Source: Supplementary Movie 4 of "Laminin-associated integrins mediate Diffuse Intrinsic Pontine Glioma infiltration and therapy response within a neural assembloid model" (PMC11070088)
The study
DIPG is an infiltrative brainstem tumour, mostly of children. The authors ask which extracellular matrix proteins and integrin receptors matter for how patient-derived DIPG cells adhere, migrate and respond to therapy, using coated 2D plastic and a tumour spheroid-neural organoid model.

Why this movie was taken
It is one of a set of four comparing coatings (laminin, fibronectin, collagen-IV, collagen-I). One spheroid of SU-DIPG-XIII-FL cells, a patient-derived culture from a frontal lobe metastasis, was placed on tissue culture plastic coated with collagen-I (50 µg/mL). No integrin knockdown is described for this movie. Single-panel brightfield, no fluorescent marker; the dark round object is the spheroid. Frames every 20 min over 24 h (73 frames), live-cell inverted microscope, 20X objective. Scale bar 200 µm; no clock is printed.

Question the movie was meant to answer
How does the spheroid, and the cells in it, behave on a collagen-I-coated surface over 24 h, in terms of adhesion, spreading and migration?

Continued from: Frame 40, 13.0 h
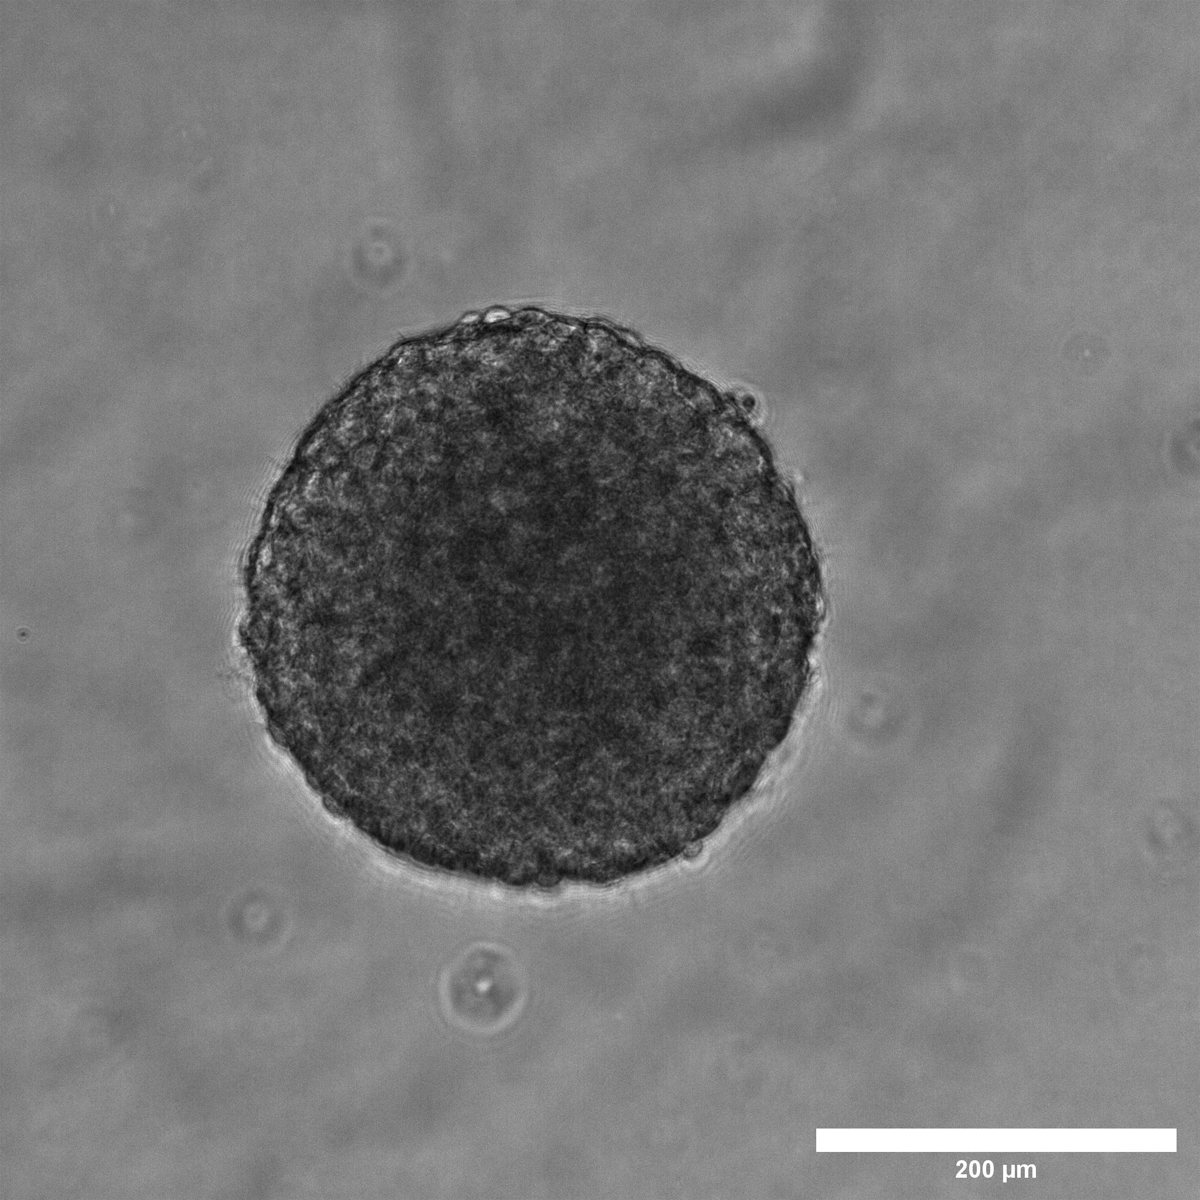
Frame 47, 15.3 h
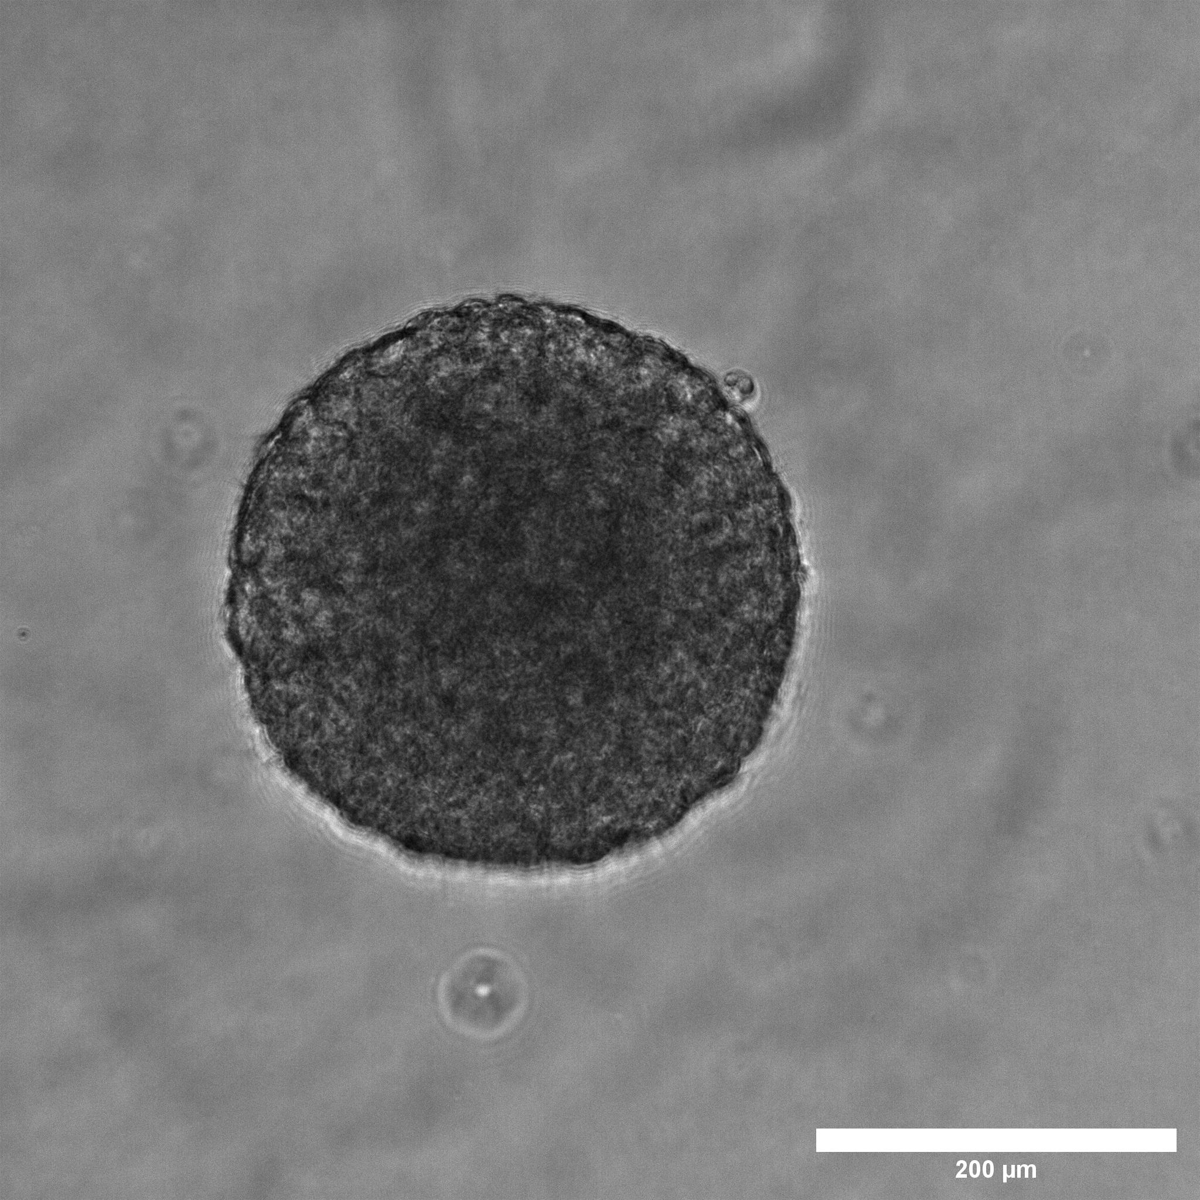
The tumour cells remain one cohesive ball, but the ball now turns faster: its cell texture rotates about 15° in the sense seen earlier, nearly all of it in two bursts, at 13.0-13.3 h and after 14.0 h. Rim and deeper texture turn together, as expected if cell-cell contacts carry the whole ball round. Its centre follows its late drift only until about 13.7 h, then reverses part of that path and also shifts sideways, ending about 14 µm away. Collagen-I therefore resists neither turning nor sliding. In mammary spheroids embedded in matrix, actively migrating cells drive such global rotations [PMC10039078]; here basal traction is possible, but so is a passive push. Diameter stays near 320 µm, with no skirt or outgoing cells.

The small dark body on the margin now looks like an extruded, probably dying cell. A clear rounded part becomes visible beside it by 13.7 h, and at 15.3 h it is a round, roughly 18 µm body holding dark granules, like a fragmenting or blebbing cell. It shifts along the margin until 14.0 h and returns, so it ends where it began while the ball turns beneath it: it must slip over the surface, loosely held.

One floating body drifts out of view by 14.7 h; another sits still until then, and travels about 150 µm by 15.3 h. A resting body is therefore a poor gauge of still medium, which weakens my earlier argument against current.

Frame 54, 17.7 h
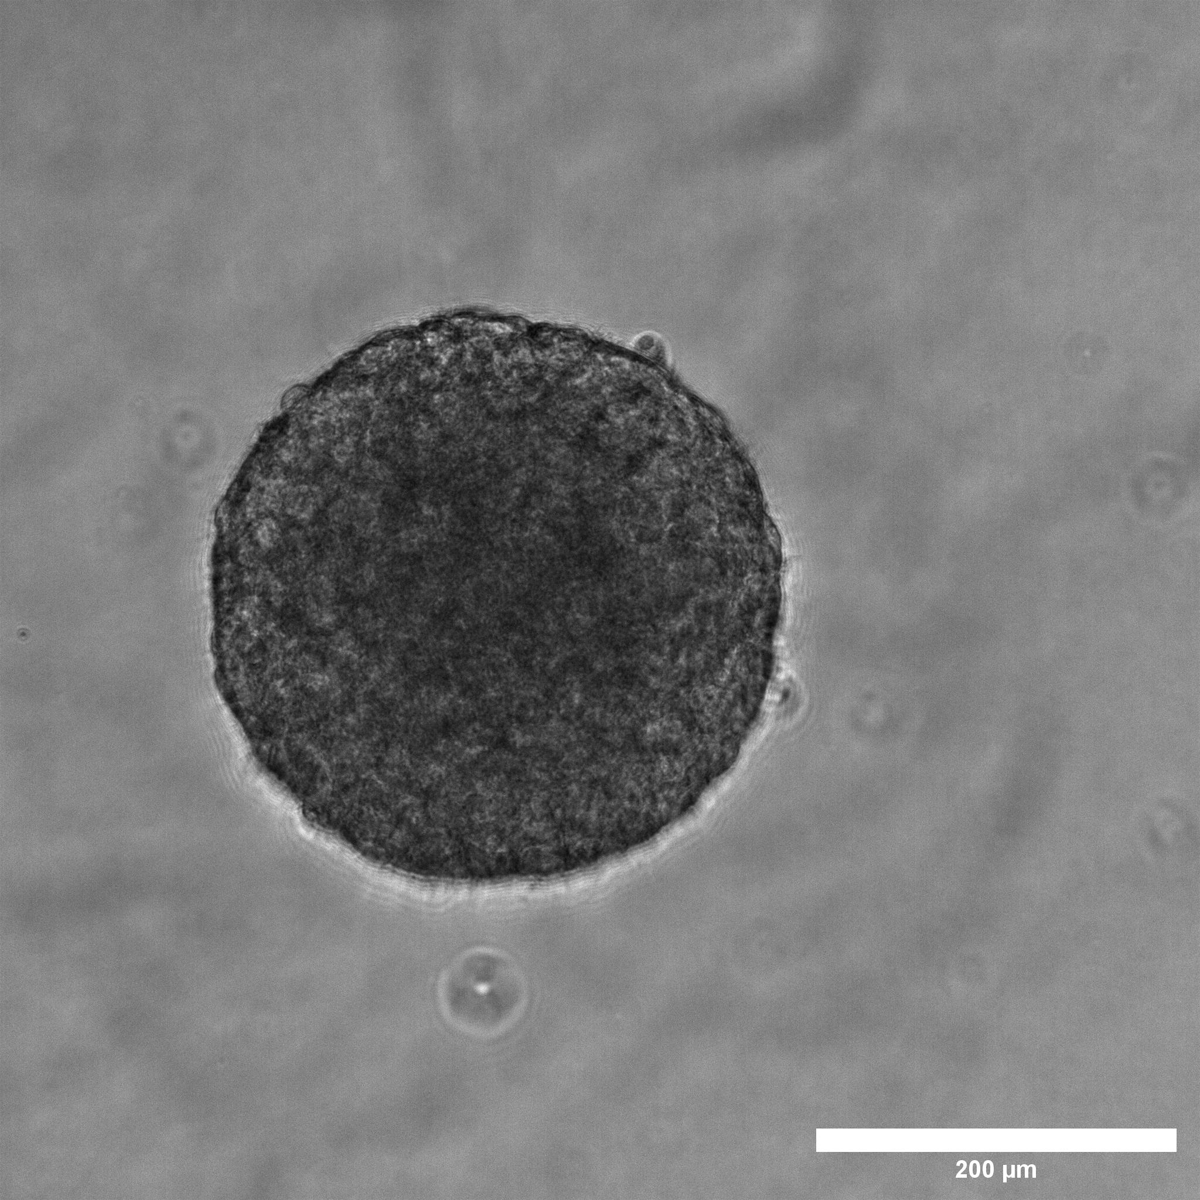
The tumour cells still cohere more strongly than they grip the collagen-I, so the spheroid continues to travel and turn as one ball: its centre moves about 12 µm while marks and a resting body stay put, and its cell texture turns about 10° in the same sense as before, at the rim and deeper in alike. Diameter remains about 320 µm, with no basal skirt or outgoing cells.

The granular, probably dying cell stays in place until 16.3 h, then moves abruptly with the turn and ends about 17° further round the margin, overshooting the ball itself; it is carried along but also slips. A second rounded body, faint at 15.7 h and sharp by 17.7 h, travels the same way more steadily. Their shared direction and the matching texture make a whole-ball turn the main motion, with local slip of loose bodies added. Uneven traction through transient basal adhesions could turn the ball, but medium flow remains possible.

Surface cells also bear fine spikes several micrometres long, probably filopodia, that point into the medium. The cells can therefore extend thin processes, yet none develops into a broad, anchored protrusion in view. The second body may be another extruded cell or a captured floating one.

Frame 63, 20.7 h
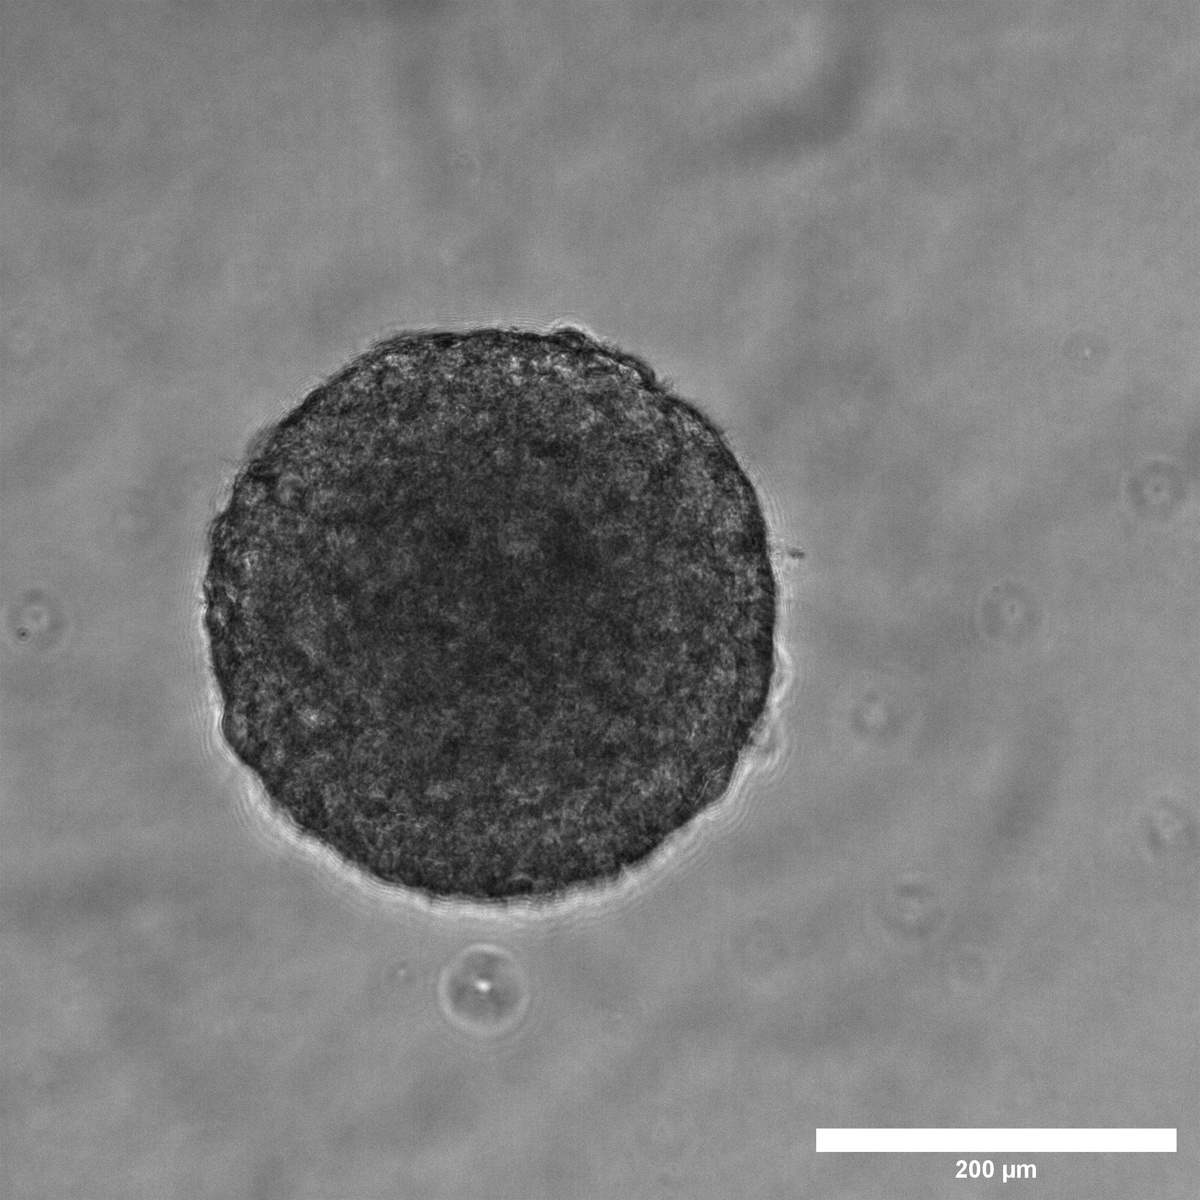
The tumour cells still hold to one another better than to the collagen-I: nearly 21 hours in, the spheroid has moved another 9 µm or so, wobbling sideways on the way, with its diameter still near 320 µm and no basal skirt or outgoing cells.

Its turn changes character. The cell texture rotates a further 11° by 19.0 h, as fast as before, and then stops making progress: it swings back and forth by 2-3° and ends about 3° back. Basal pulling may have become balanced, or a passive push may have eased.

Loose surface bodies do not follow the ball exactly. One rounded body leaves profile by 18.7 h. The other shifts slightly with the turn until about 19.0 h, then slips back along the margin further than the ball does, and blurs. On the same flank, a small dark streak beside the margin advances until 20.0 h, past the time when the turn stalled, then goes partly back. These differences fit slip over the surface, not the absence of a turn. The streak is probably debris or a cell fragment, not an anchored process. Fine filopodia-like spikes persist on the rim.

A floating body drifts about 130 µm and stops by 19.3 h, so passive transport may contribute alongside weak, short-lived basal traction.

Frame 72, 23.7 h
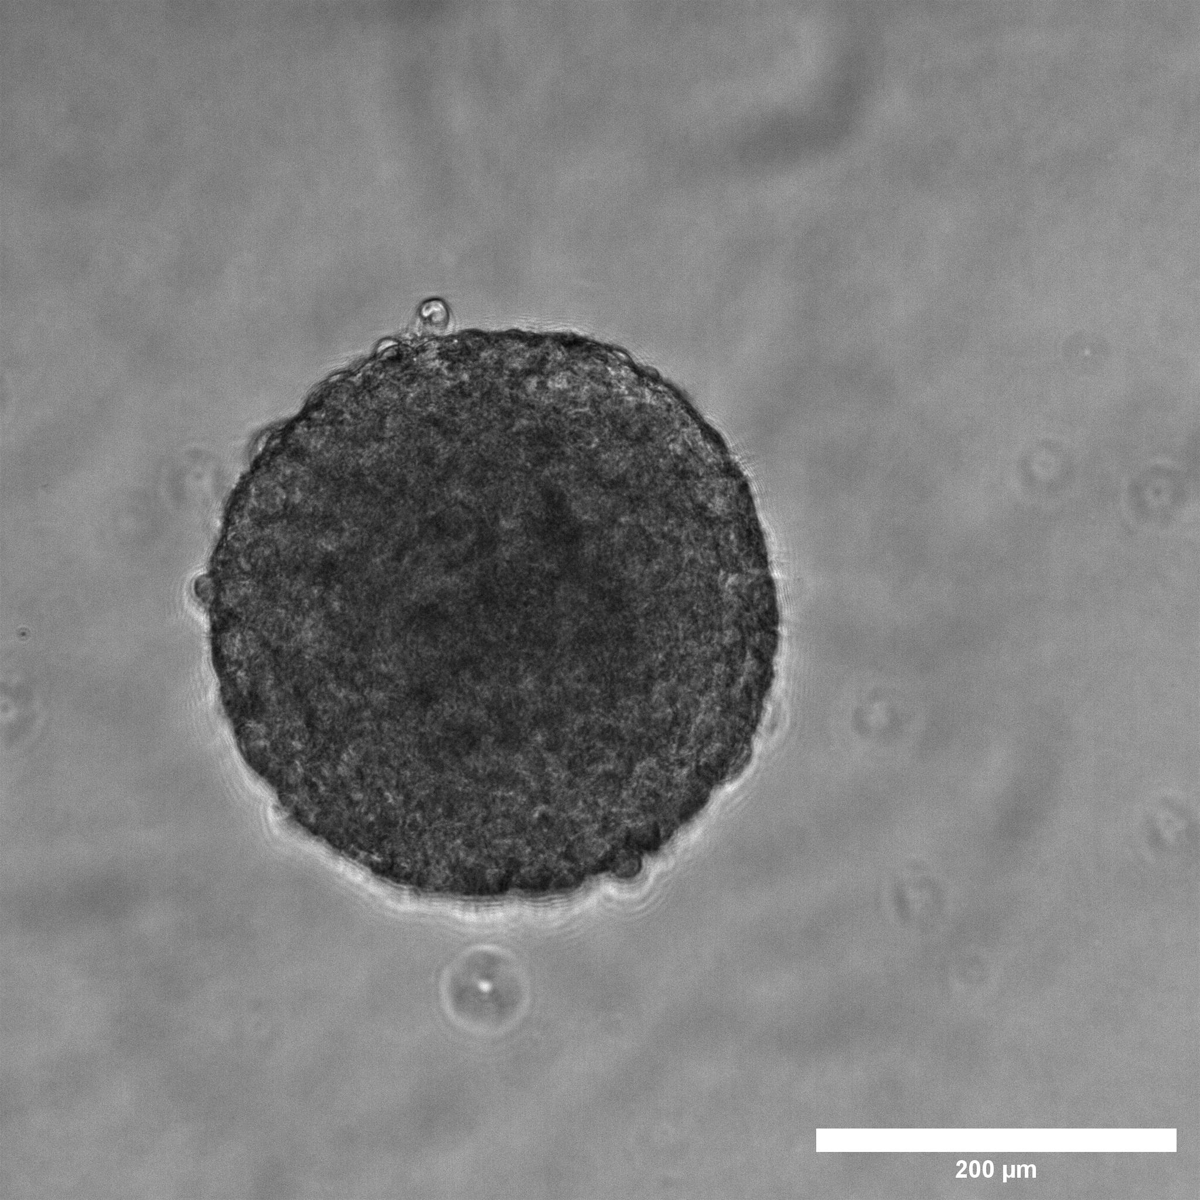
The tumour cells near the end of the day as they began it, cohering as one ball that collagen-I neither anchors nor spreads. The spheroid moves about 11 µm by 22.7 h while its cell texture turns some 11° in the long-standing sense, with reversals; then the centre returns almost to its starting place by 23.7 h and the texture turns about 6° back, while a round body resting nearby stays put. This retraced path fits passive rocking or a loose, elastic basal hold better than sustained crawling. Diameter remains about 320 µm, with no basal skirt or outgoing cells.

The surface changes too. A bright, rounded body appears low on the margin at 23.0 h, rises at 23.3 h, and stands almost clear of it by 23.7 h as a sphere about 18 µm across, with smaller bulges elsewhere. It may be an extruded, possibly dying cell, a floating cell that has been captured, or one rolled into profile; it is not migrating on the coating.

These cells probably engage collagen-I too weakly to overcome their cohesion, through low levels or activity of α1β1 or α2β1. This movie measures neither, and cannot rule out a poor coating.

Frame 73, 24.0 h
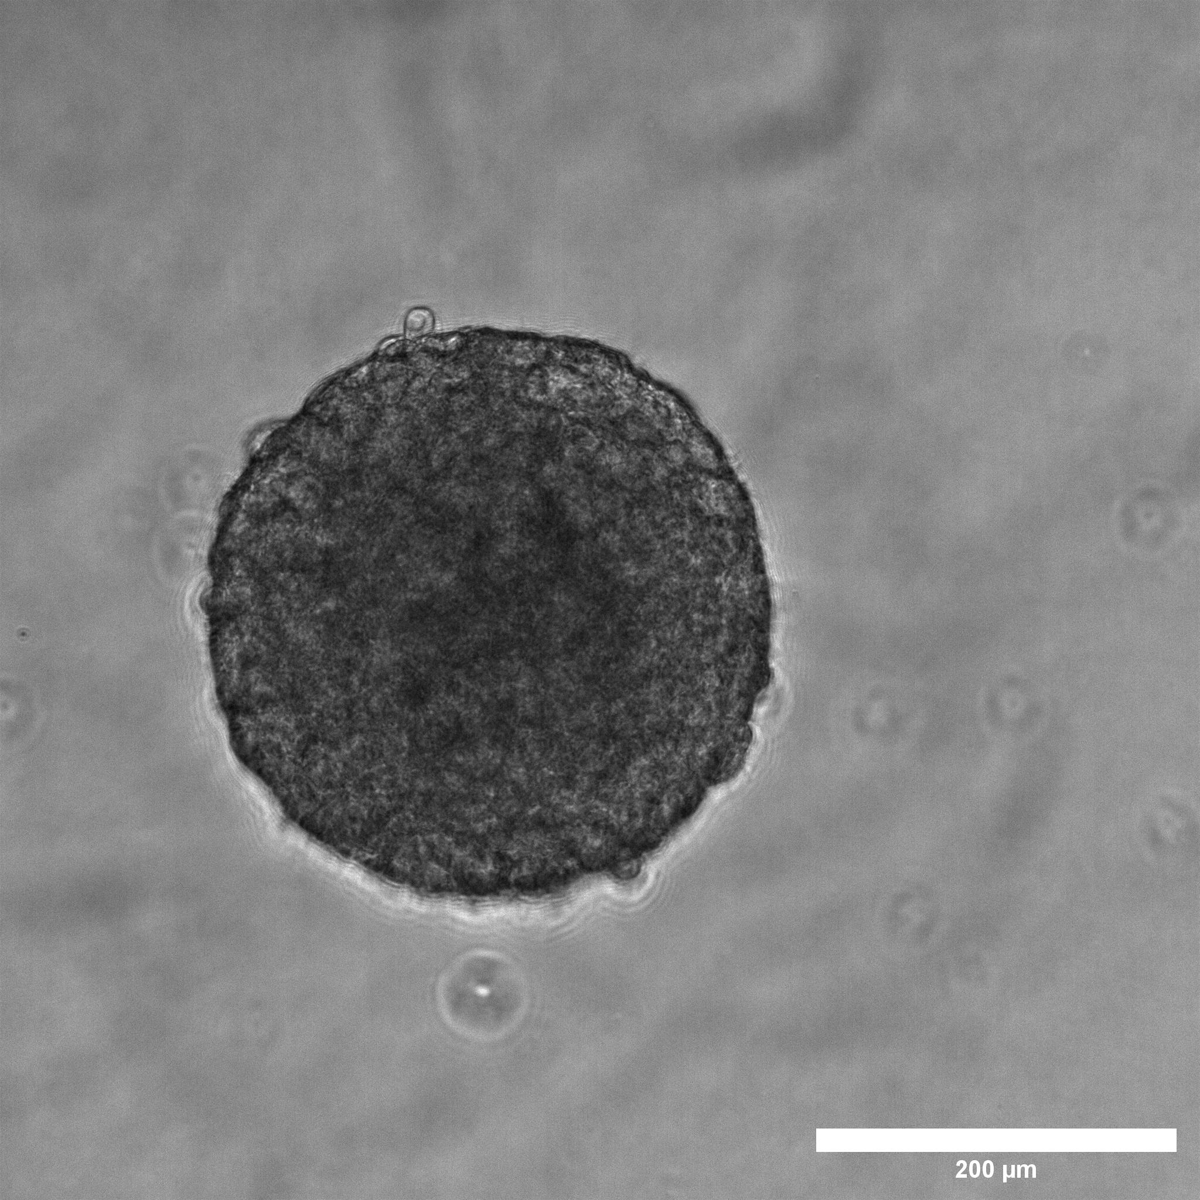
The tumour cells close the 24 hours as one cohesive ball, about 320 µm across, which collagen-I has neither pinned nor spread. In the last 20 min the centre moves only about 2 µm and the cell texture turns only about 1°, with no basal skirt and no cell in view on the coating.

The surface stays loose. The rounded body that stood nearly clear of the ball remains attached but slips almost 10 µm along the margin and sits slightly closer to it. It keeps its size but looks clearer and less granular, which fits a dying or blebbing cell, though a change of focus could contribute. A new notch and lobe on the opposite flank suggest small shifts of surface cells or slight rolling.

In many cell types, productive integrin-collagen adhesion would flatten the basal cells within hours. Here cell-cell cohesion apparently wins throughout: the ball has turned about 70° over the day without releasing a visible migrant. Weak collagen receptors remain a guess; the movie cannot exclude a poor coating or a poorly motile spheroid, which the other coatings could test.

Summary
A spheroid leaves its compact form only if basal cells grip the substrate strongly enough, normally through integrins linked to actin, to pull against the cell-cell contacts and matrix that hold it together. Here cohesion prevailed for all 24 h. The tumour cells began as a smooth ball on collagen-I (0.0 h), and its diameter stayed at about 320 µm, with no visible basal skirt and no cell crawling away.

The ball was not pinned. It wandered, reversing part of its path between about 11 and 13 h and retracing a short excursion by 23.7 h, and ended roughly 37 µm from its start. It also turned as a unit. The texture of its cells rotated about 70° in one net sense, rim and deeper zone together: some 33° by 13.0 h, a further 36° by 19.0 h at about 6° per hour, then little more than back-and-forth swings. Cell-cell contacts probably transmitted this turn; weak, short-lived basal traction or medium movement could have driven it.

Loose rounded bodies appeared, slipped over the turning surface and left profile, including a granular, probably dying cell at 15.3 h and a rounded body still attached at 24.0 h. Surface cells also bore fine, filopodia-like spikes, but no broad protrusion grew from them in view.

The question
On collagen-I, this spheroid neither spread visibly nor released migrating cells, and it remained loosely held. The outline at 0.0, 7.7, 13.0, 20.7 and 24.0 h keeps its size, with no cells on the surrounding coating. The focus lies on the ball's margin, probably above the coating, so thin lamellae under or close to the ball could be missed; whole migrating cells or thick processes should still show as blurred shapes, as they do in the companion fibronectin movie. For adhesion the answer is partial. Sliding past fixed marks and turning by about 70° argue against firm anchorage, but weak or transient contacts beneath the opaque ball cannot be seen. The culture itself is not immobile: in the companion laminin movie, cells had already spread out around their spheroid by 2.7 h. The movie does not show why adhesion fails here. Low collagen-receptor activity is a guess, and one spheroid cannot exclude a poor coating.

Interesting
First, the spheroid turned about 70°, fastest between 13 and 19 h, mostly in one sense. I am confident of the turn, because texture near the rim and deeper in agree, but not of its cause. In mammary spheroids embedded in matrix, actively migrating cells produce global rotations [PMC10039078]; uneven basal traction could do it here, but so could passive torque from the medium, since floating bodies also moved. Tracking spheroids beside fixed, killed spheroids or inert beads of similar size and density, with and without a β1-integrin-blocking antibody or a myosin inhibitor, and imaging basal paxillin by TIRF, would test it.

Second, the spheroid did not visibly enlarge in 24 h. Slow division, death balancing division, or compaction could explain this. I am confident about the steady diameter, but not about the cause, because height is unseen. EdU and cleaved caspase-3 staining, with 3D volume measurements, would separate these.

Third, rounded bodies slipped over the surface at times and speeds different from the ball's own turn. This could mean extrusion of dying cells, a mobile surface layer, or capture of floating cells. The slip is clear, most of all for the granular cell that stayed in place while the ball turned about 15° beneath it (13.0-15.3 h); the origin of the bodies is not. Light-sheet imaging of mosaically labelled nuclei with a death dye, plus differently labelled floating cells, would distinguish these.

